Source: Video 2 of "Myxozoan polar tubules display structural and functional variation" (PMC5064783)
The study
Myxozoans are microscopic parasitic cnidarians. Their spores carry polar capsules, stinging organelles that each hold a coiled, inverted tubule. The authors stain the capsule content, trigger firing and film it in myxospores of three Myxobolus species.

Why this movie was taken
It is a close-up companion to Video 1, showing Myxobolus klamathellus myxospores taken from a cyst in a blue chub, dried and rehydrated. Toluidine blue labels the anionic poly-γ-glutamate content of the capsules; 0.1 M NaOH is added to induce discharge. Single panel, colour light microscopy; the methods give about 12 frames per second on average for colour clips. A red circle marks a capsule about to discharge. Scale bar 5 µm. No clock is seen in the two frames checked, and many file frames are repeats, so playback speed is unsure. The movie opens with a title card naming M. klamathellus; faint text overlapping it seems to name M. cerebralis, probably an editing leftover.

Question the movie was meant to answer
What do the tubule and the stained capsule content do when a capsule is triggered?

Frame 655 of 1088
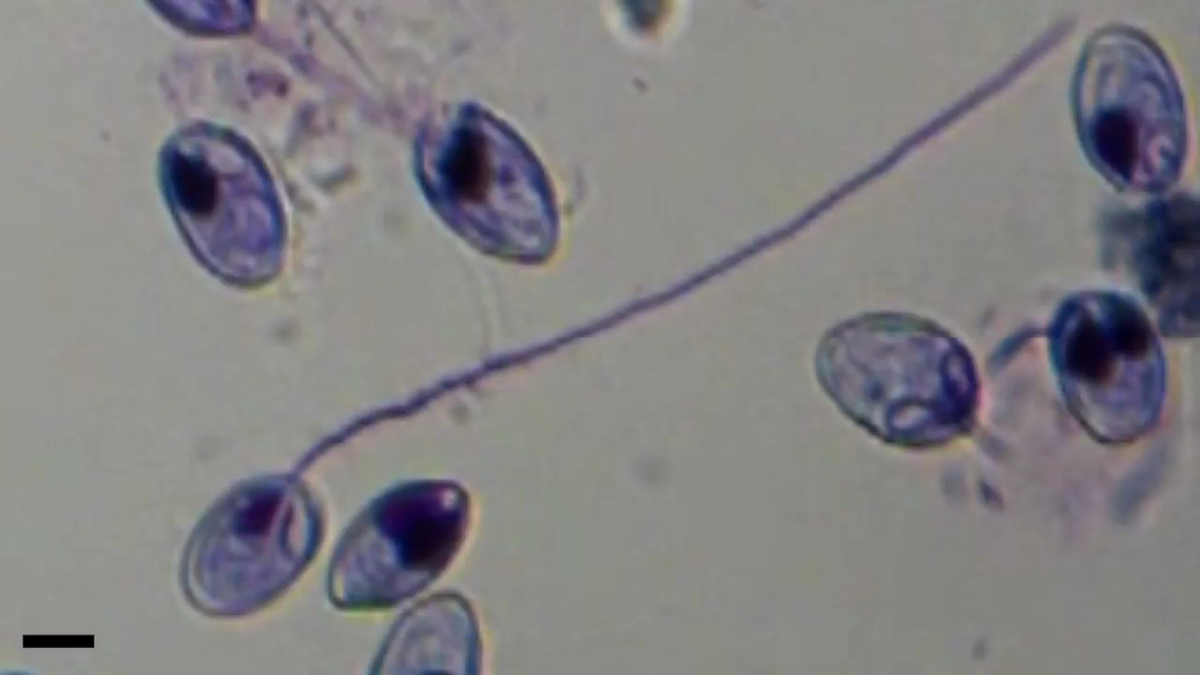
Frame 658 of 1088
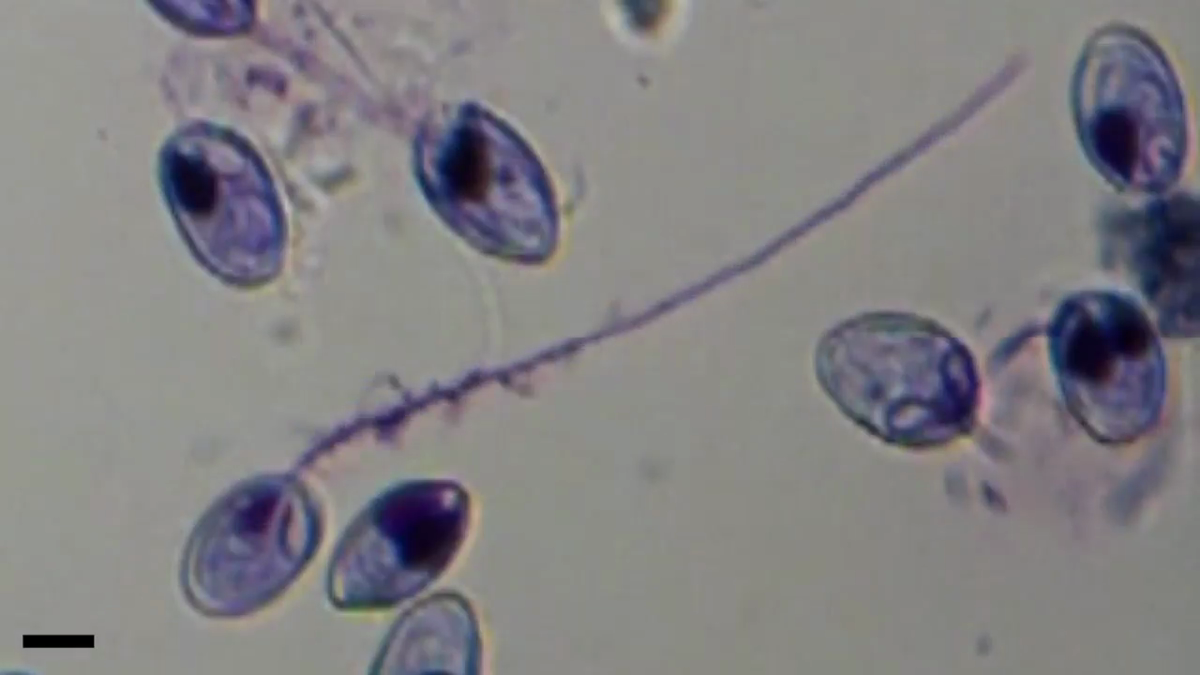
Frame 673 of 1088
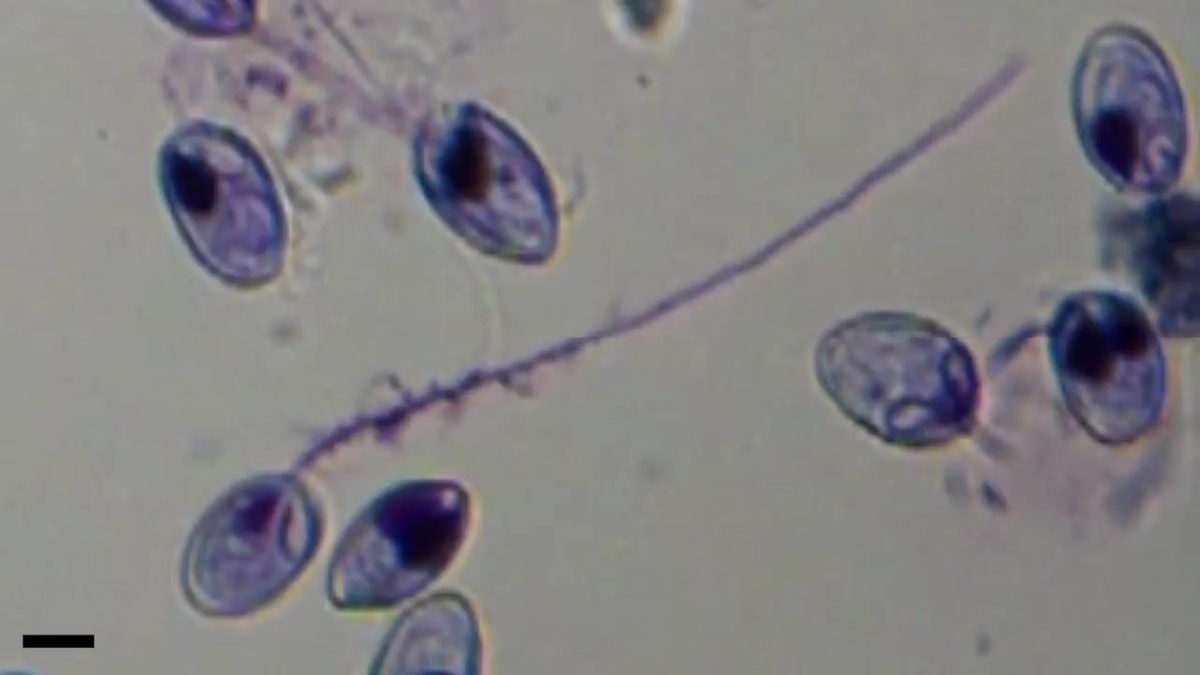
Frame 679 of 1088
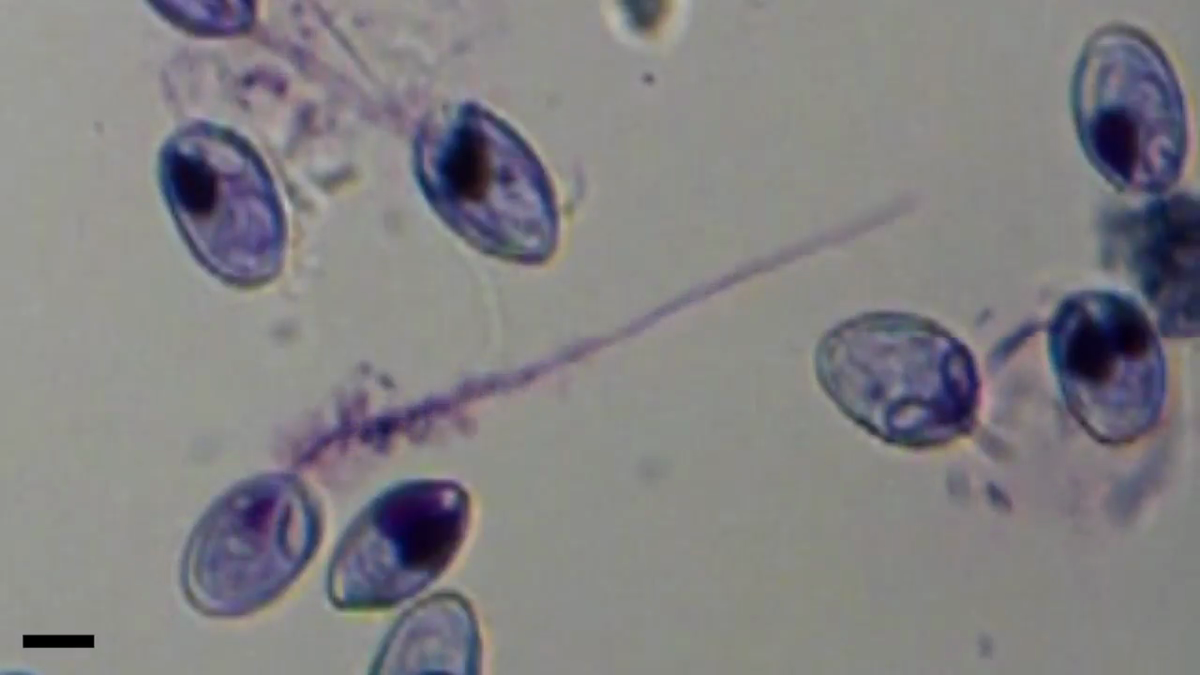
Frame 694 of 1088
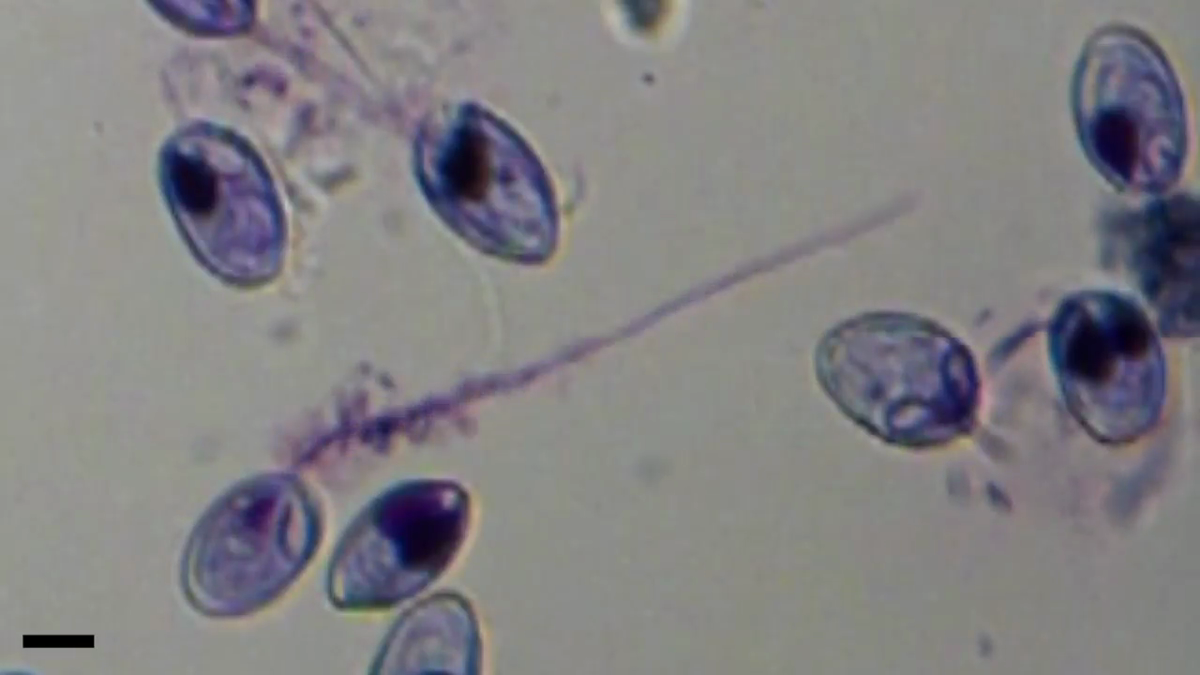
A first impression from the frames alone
The everted tubule contracts along its length to about 40% of its maximum and carries its stained tufts inward. Seen: visible length goes from about 67 µm (617–655) to 62 (658), 49 (679), 37 (703), 31 (832) and about 26 µm (1087), while the base stays fixed at the spore apex. Between 673 and 679 the outer tufts move toward the apex in about the same proportion as the tip, and tip defocus cannot do that. Inference: the wall behaves like an inflated elastic tube that recoils as pressure is lost. On a host, an anchored tubule that shortens this much could reel the spore in. Tilt or focus may add to the apparent loss, since the distal shaft looks sharp again late in the clip.

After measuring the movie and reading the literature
Fired parasite stinging thread shortens, as already reported
After this fish parasite fires its stinging thread, the thread shrinks to about two fifths of its full length while dye leaks from its inner half, which the source paper itself reports, plots and draws.

One part of the finding did not hold up. The dye tufts were said to travel inward in the same proportion as the tip. A scaling test gave 1.06 where the tip ratio is 0.80, and 0.85 where it is 0.78, although the same test recovers imposed stretches on synthetic copies. Marks matched by eye move inward, by 0.73-0.84 in the outer part but only about 0.92 for the innermost knot. Since dye also spreads, this neither proves nor excludes uneven shortening.

The main part is right. The Myxobolus klamathellus tubule turns inside out to about 66 µm, then shortens with its base on the spore: 66.2, 65.4, 61.1, 49.1, 38.5, 32.3 and finally 26.2 µm, or 40%. Repeated frames in the slow-motion section are held exposures. Two spores by the base stay within 0.3 px and one further away shifts about 2 px, so neither stage nor focus explains it. The distal shaft blurs midway, making those tips less certain, but it is largely in focus at the end and still short. A tube of fixed length would have to rise about 61 µm, and the shaft stays nearly straight, so neither tilt nor in-plane coiling explains the loss.

All five discharges looked at in the paper's movies shorten: this one, one each in Videos 1 and 3, one M. shantungensis (to 50%) and one M. cerebralis (to 72% at the cut). The Video 1 event was judged by eye, and the end in Video 3 is faint. In the single anchored case, the spore moves about 19 µm and then slips back about 1.5 µm.

The source paper says this. Its abstract announces extension then contraction; its results describe about 10% shortening and then contraction to about half, citing this movie; Fig. 1b plots the curve to about 45%; Video 3 is presented as anchoring and pulling. Reeling in a spore is the paper's own point, and it cites earlier work for it.

The cause is not tested. Elastic recoil is the paper's reading and the likeliest. 'As pressure is lost' goes further: the authors argue from M. cerebralis, which leaks no dye, that contraction does not need pressure release through openings. NaOH was the trigger throughout, so alkaline shrinkage of the wall remains possible. What is left unreported is local strain along the shaft, which one blurred tubule cannot settle. The finding is real, and it is the paper's own result.

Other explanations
1) Tilt out of focus: a fixed 66 µm tube seen as 26 µm would need about 61 µm of height, yet the shaft is largely in focus at 1087. It may add a little at 703-859. As sole cause about 1%. 2) An unseen dye-emptied tip: the distal shaft does pale, so the trace may lose some true length, most of all in Video 3. Against it as main cause: the spore is hauled and the still stained M. cerebralis tubule shortens. About 3%. 3) Re-inversion or withdrawal into the capsule: no double-walled segment seen, but resolution is limited; about 3%. 4) Wall shrinkage caused by NaOH rather than recoil: not excluded, since discharge was induced by NaOH throughout; about 15-20%.

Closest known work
Nearest: PMC5064783 (opened, read in full), the source: same event, same movie, same conclusion. Left as new: only local strain along the shaft, unresolved here. PMC5566210 (opened at keyword passages, Ceratonova shasta): says fired tubules anchor the spore, in some cases by contracting. PMC4321713 (opened at keyword passages, Cnidoin): elastic protein in Hydra capsule wall and developing tubules, with capsule recoil; the passages read show no tubule shortening after discharge. PMC9205923 (opened at keyword passages, Nematostella): elastic energy drives eversion; the passages read describe no later contraction. The source also cites earlier reports of contraction pulling a spore to the host (its refs 20, 21, not opened).

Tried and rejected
The first tracing used wrong tip and base points from a rescaled picture; redone in a check. Percentages printed in a check used an assumed 67.5 µm; the 40% here uses the measured 66.2 µm. Profile scaling did not support a common strain although its synthetic control worked. Scaling between 655 and 659 was also inconsistent (0.77 and 1.2 in two windows), because new dye tufts appear between them. A volume estimate from width was dropped because of blur. Searches found no closer paper than the source.

